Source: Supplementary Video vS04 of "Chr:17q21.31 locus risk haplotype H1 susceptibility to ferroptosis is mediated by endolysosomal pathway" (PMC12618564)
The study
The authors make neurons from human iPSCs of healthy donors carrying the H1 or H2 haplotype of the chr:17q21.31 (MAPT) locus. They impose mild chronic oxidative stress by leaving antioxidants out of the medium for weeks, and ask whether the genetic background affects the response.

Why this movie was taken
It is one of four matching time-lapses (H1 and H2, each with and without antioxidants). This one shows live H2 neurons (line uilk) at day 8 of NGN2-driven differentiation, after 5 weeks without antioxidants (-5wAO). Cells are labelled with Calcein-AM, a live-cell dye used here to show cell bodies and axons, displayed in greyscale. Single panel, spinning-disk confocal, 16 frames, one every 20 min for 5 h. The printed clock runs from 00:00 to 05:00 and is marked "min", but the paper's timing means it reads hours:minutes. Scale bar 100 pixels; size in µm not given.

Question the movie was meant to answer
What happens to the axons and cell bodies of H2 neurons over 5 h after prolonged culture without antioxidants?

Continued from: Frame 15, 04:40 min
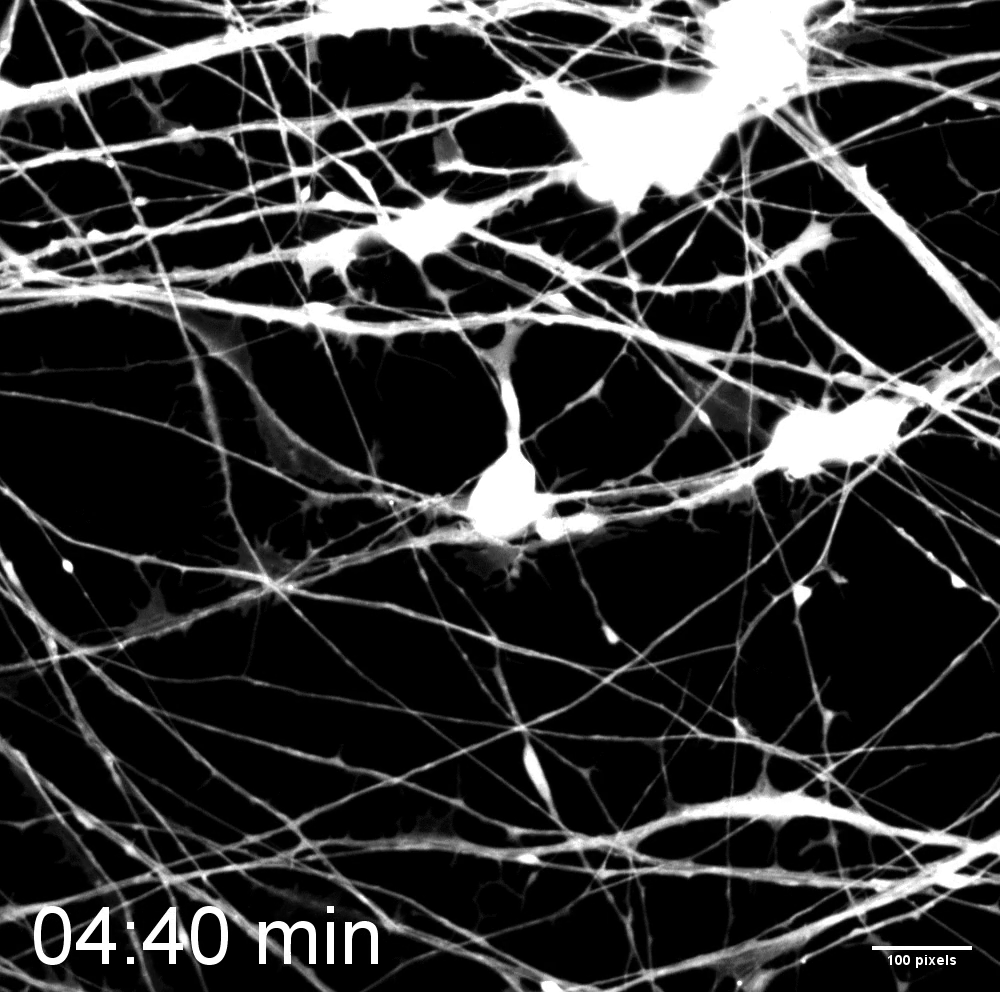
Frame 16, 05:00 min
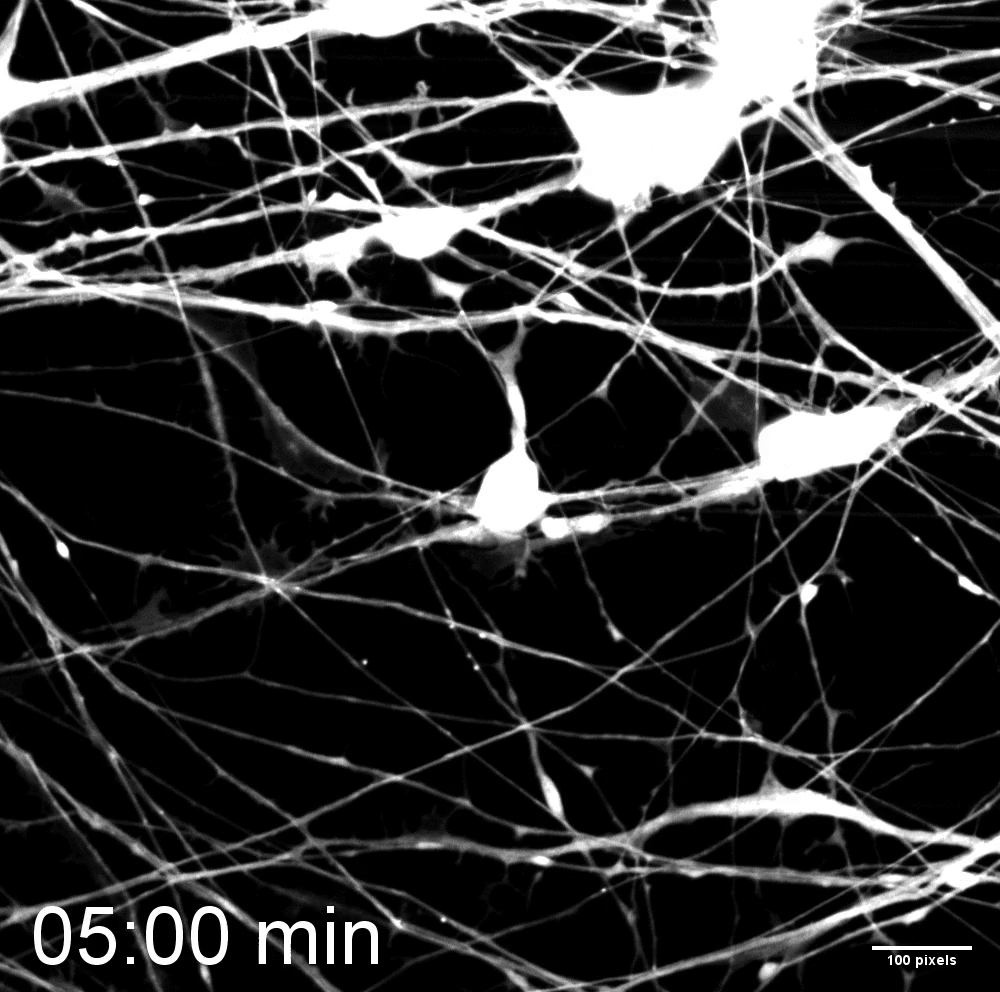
The neurons end the recording still growing and moving material, with their network largely intact. The new process from the cluster extends to a neighbouring neurite and loses its terminal sheet, probably as its growth cone narrows on meeting that neurite; contact is unproved in projection. The older growth cone changes from a spiky flare to a smoother wedge with a fine leading process, which suggests it is consolidating around one direction. A branch below the elongated soma fills into a bright triangular swelling, and a spiky lamella appears on the far left.

The spindle swelling slides down its axon again, so it is not a fixed bead. The lower-left swelling leaves only a faint trace, while the newer one on the thin axon farther left shifts back up its track. The far-right swelling grows longer almost in place, which keeps local beading possible there. The right-hand soma smooths its edge, so its small lobes were transient. A few isolated bright puncta appear in the lower network, possibly debris, vesicles or early beads.

Over five hours, these H2 neurons show no widespread axon fragmentation or dye loss despite prolonged antioxidant withdrawal. Any haplotype or antioxidant effect needs the matching movies.

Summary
These human neurons hold a network of axons open on microtubule tracks, while their growth cones and lamellae explore with protrusions probably driven by actin. Calcein is made fluorescent by esterases and retained by intact membranes, so it reports living cytoplasm.

The network was largely intact at 00:00. By 01:20 the central neuron had filled its right-hand process, then emptied it again. From 01:40 to 02:40 a bulge in its upward process moved inward, from beyond the axon bundle to the soma. A thick body passed along a neurite beside the right-hand soma at 02:40 and left a thin, continuous neurite. In rodent hippocampal neurons, actin waves widen neurites for a while as cargo moves through (PMC4805541); that is one possible cause of such bulges, but those waves run outward from the soma. Near the cluster, a growth cone crossed a neighbour by 02:20, compacted by 04:00, flared again at 04:40 and was a wedge with a fine leading process at 05:00. A spindle swelling formed by 01:20 and slid both ways along its axon. Somata also moved or changed shape. At 05:00 the cells still retained dye, and most axons remained continuous, now with several compact swellings.

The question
Over 5 h, most axons of these H2 neurons stayed continuous and their somata stayed alive, with active growth cones and no widespread fragmentation or dye loss (compare 00:00, 02:40 and 05:00). The matching H1 movie without antioxidants shows what breakdown looks like with this dye: isolated round bodies rise from about 54 to 89, and the largest connected piece of network falls from 88% to 58% of the labelled area. Here such bodies number 1 to 7 with no rise, as in the H2 field with antioxidants (2 to 7).

Local change did occur. Compact swellings are more conspicuous at 04:00 and 05:00 than at 00:00, although the higher late brightness could exaggerate this. Most that could be followed moved or dispersed, which favours traffic. One on a far-right axon appeared by 02:40, stayed in place and grew, with beads beside it, so mild local stress cannot be excluded. Compact swellings also appear in the H1 field with antioxidants, so they are not specific to withdrawal.

The movie answers the question partly. It shows short-term behaviour clearly, but not losses during the preceding five weeks, nor mitochondrial or synaptic health. The matching fields suggest that H1 fares worse without antioxidants, but one field each cannot establish a haplotype effect; replicates are needed.

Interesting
1. The right-hand soma shifts along its bundle toward the central neuron by about 60 pixels, roughly half its length, between 00:00 and 05:00, while the central soma moves about 10. This could be somal translocation. Confidence is moderate, because two cells may share the outline. Nuclear labelling with sparse membrane labelling would separate them, and myosin or dynein inhibition would test the motor.

2. A broad axon segment condenses into a spindle by 01:20 and then shuttles over about 60 pixels until 05:00. It could be a cytoplasmic packet, a cluster of organelles or an early stress swelling. A similar spindle slides along an axon in the H2 field with antioxidants, which weakens the stress reading. The movement is well supported, but its nature is not. Mitochondrial, lysosomal and microtubule markers, imaged every few seconds, would distinguish these.

3. The growth cone crosses a neurite, compacts and then flares without withdrawing far. This could be a pause for sampling contacts before choosing a direction. I am confident of the shape changes, less so of contact, since this is a projection or a single plane. Z-stacks with actin and microtubule reporters would test it.

